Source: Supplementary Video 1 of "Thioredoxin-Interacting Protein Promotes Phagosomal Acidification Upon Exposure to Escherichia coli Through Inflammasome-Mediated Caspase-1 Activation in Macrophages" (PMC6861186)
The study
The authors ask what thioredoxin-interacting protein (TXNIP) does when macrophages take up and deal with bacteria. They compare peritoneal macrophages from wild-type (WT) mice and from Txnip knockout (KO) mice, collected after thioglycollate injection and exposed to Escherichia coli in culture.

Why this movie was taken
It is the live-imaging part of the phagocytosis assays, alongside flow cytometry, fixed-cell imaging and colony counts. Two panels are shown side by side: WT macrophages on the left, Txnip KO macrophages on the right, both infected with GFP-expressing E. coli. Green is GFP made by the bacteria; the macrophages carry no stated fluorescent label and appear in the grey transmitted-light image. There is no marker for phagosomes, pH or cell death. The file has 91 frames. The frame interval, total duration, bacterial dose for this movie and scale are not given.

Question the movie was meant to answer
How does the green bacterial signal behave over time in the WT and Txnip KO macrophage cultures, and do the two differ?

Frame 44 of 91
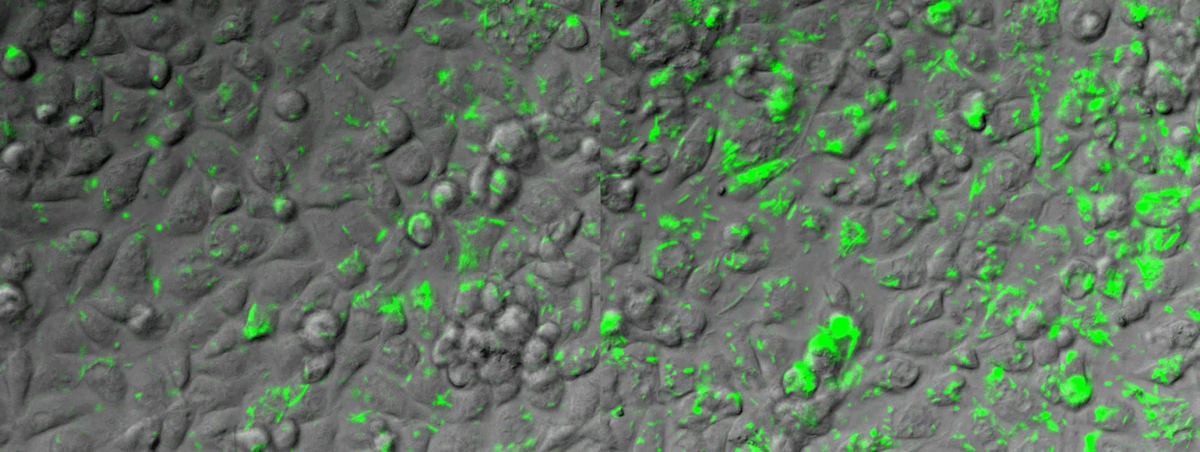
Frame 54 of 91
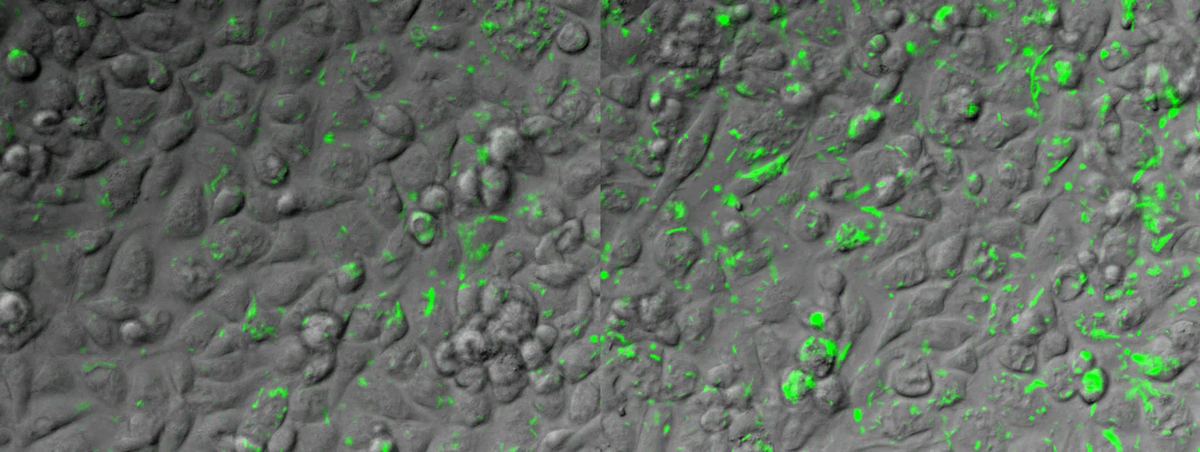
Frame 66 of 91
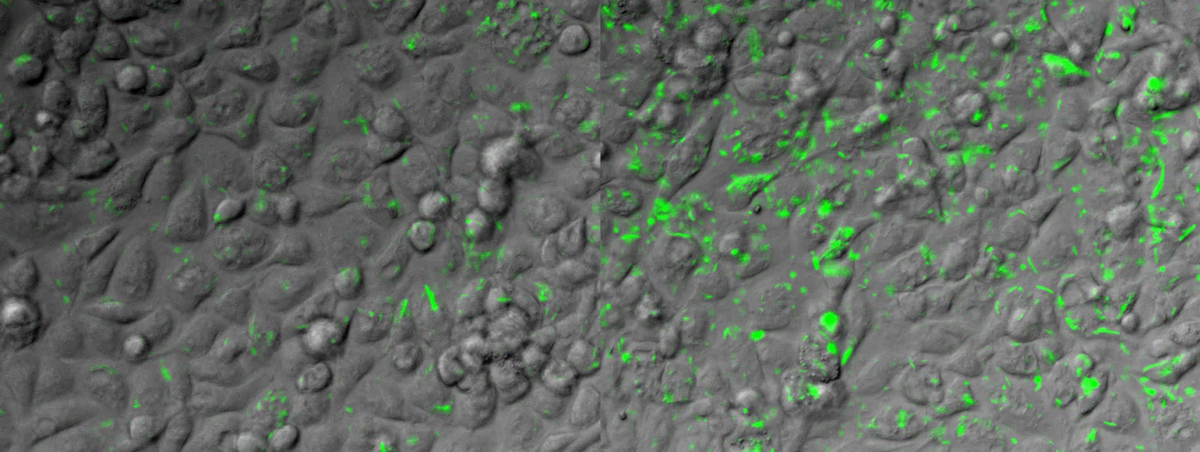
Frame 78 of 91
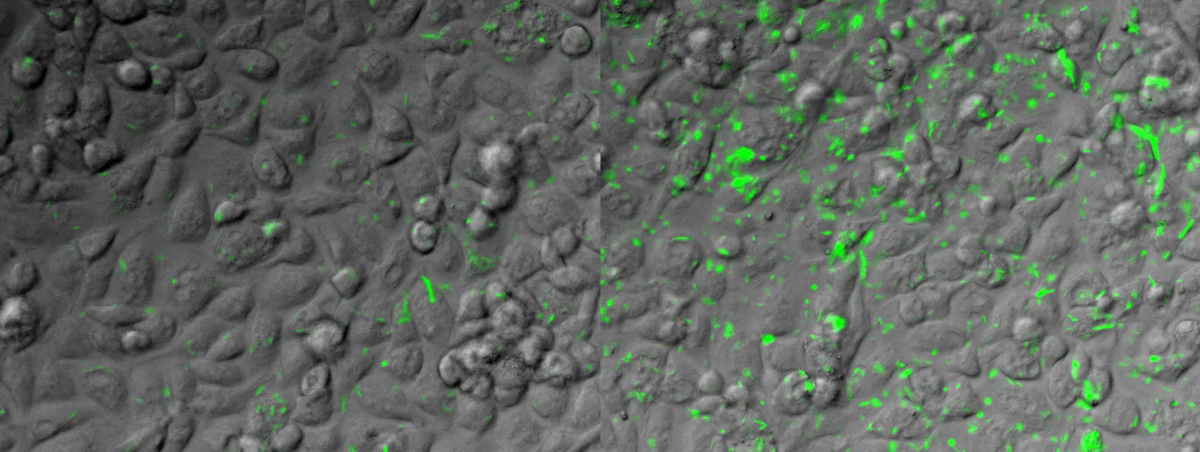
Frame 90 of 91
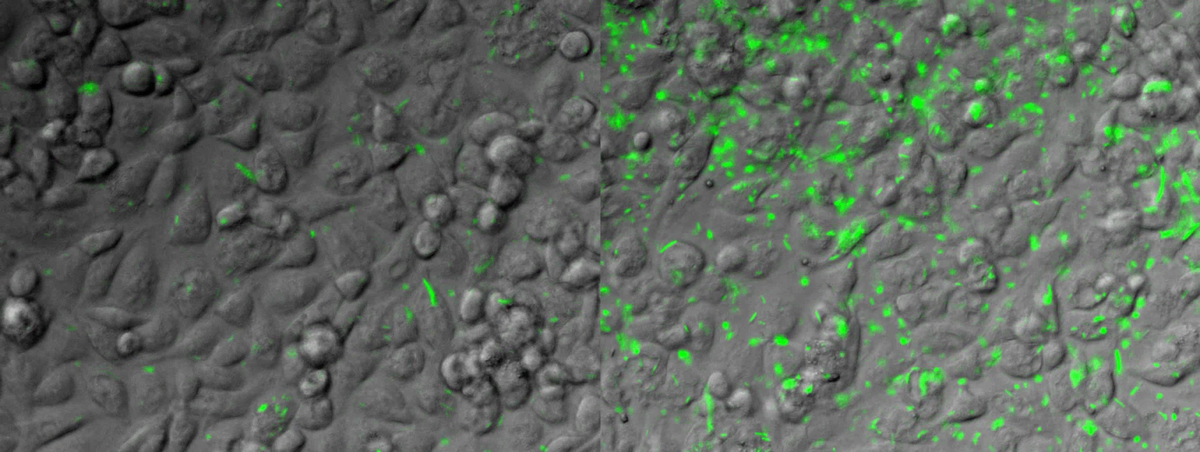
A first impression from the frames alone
One rod lies along the same KO macrophage border for about half the movie without being cleared or visibly lengthening. Seen: a single slightly curved rod follows the upper border of what looks like one rounded macrophage in nearly every sampled frame from 44 to 91. Free rods around it turn over between frames. It does not clearly dim, move inward, split or lengthen, and by frames 88-91 it tilts and partly lifts off the outline. Earlier, about frames 31-42, the cell in this place rounded up, carried much GFP and then lost most of it. One KO macrophage may therefore lose most cargo yet fail to finish with one rod. Knowledge: rods that touch along their side are harder to engulf than rods met at the pole, and motile free rods would not stay. Inference: a stalled side-on cup, a rod tethered outside, or a non-dividing survivor just under the membrane. The notes do not follow this rod.

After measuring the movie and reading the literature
A long bacterium persists beside one macrophage
In a single Txnip knockout macrophage, one unusually long E. coli that does not grow stays at the cell's border for over half the movie and moves with the cell after most other bacteria in it have dimmed, but whether it is outside, half-eaten or just inside cannot be told, and nothing ties it to the loss of Txnip.

What could not be tested comes first. The movie has no outside-only stain, membrane marker or depth, so it cannot show whether the rod is outside the macrophage, in an open cup, or just inside. The count is one rod on one cell.

The observation itself holds. A macrophage in the Txnip knockout panel rounds up around frames 31-35 full of green bacteria, and most of that signal is gone by frame 42. A rod stays at its upper border from about frame 35 and was measured in 47 of 48 frames from 44 to 91. It is one object: length 20.4 +/- 1.1 px without significant trend, and 94% occupancy of the spot against a median of 0% elsewhere. It moves with this cell better than with seven control patches, though 4.5 px of motion per step is unexplained. It is unusually long, since typical rods measure 8-9 px.

My preferred reading, at about 50%, is a rod held side-on outside or in an open cup. It lies on the DIC outline, tilts sharply between frames, and in frame 88 one end appears to stand off the cell. Longer E. coli are known to be engulfed less and more often only in part.

Several results count against this. The paper's Fig 4D shows a long rod overlapping Lamp1 in a knockout macrophage at 6 h, and Fig 2F shows intact rods around a knockout cell's edge. The rod could thus be an ordinary undigested one under the membrane, as the paper proposes for knockouts; I give this about 33%. In my survey against a time-shuffled null, long rods did not clearly outlast short ones. Another knockout rod of similar length vanished or tilted away. So length as the cause is untested here.

A Txnip effect is not shown either. One long green object also lasts in wild type, but it may be a bundle and is not clearly attached to a cell. It neither proves nor excludes a difference between genotypes.

Absence of growth means little, because the culture medium and retention assays contain antibiotics, and the frame interval is unknown.

The paper shows retained border rods as fixed snapshots but follows none in time. What remains new is a time record of one case. Deciding test: outside-only anti-E. coli stain with membrane, actin and Lamp1 markers in timed stacks, scoring closure against rod length and contact angle in both genotypes. A border rod that stains from outside supports the open-contact reading; a protected rod inside Lamp1-positive membrane refutes it.

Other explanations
1. Rod inside, just under the membrane, slow to be digested: about 33%. For: Figs 2F, 4D and Supplementary Fig 6B show intact rods, some long and many near the border, overlapping Lamp1 in KO cells at 6 h; this is the paper's own KO phenotype. In frames 74-79 the rod hugs an inner ring. Against: large tilts, apparent lift in frame 88, no inward travel.

2. Rod held by substrate, debris or an unseen lamella, with the cell beside it: about 14%. For: residual motion of 4.5 px not explained by the cell. Against: co-motion above seven controls.

3. Different rods replacing one another: about 2%. Against: 94% occupancy with constant unusual length.

4. Non-bacterial fibre: about 1%. A dead bacterium cannot be told from a live one under any reading. Repeated frames and stage drift excluded.

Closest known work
PMC11410268 (passages opened; nearest opened): macrophage engulfment of uropathogenic E. coli falls exponentially with length, and filaments are more often partly engulfed. Same: a long E. coli apparently not fully taken in. Differs: THP-1 cells, endpoint 3D images with membrane classification; here one rod followed in time without that classification.

PMC6861186 (source, opened): fixed KO cells with intact, sometimes long, rods at 6 h. Same: retention at the border in KO. Differs: snapshots, read as intracellular.

PMC3791455 (passages opened): live DIC; filopodium-E. coli contacts last up to 40 min without uptake. Differs: filopodia and coated substrate.

Not available, seen only as cited in a check: Moller 2012 (race to the pole; filamentous E. coli) and PMC3871431 Prashar 2013 (filamentous Legionella; refused).

Left as new: only the time record of one rod on one cell that had dimmed most of its other bacteria.

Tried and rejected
Wrong target first: rods right of and above the aggregate turn over. Frame repeats: none. Stage drift: too small. Replacement: rejected. First persistence survey: linker too strict. Second, looser survey with a shuffled null: no clear length effect, so the claim that long rods resist clearance within this movie was dropped. WT repeat: downgraded, since it may be a bundle and its co-motion was x 0.66, y 0.52 against controls up to 0.62 and 0.51, residual 3.0 to 2.5 px. Co-motion control failed once with a script error and was rerun. Bow reversal in frames 46, 57 and 88: sub-pixel, not used as evidence. Searches for a rod followed side-on to a stalled end gave nothing closer.

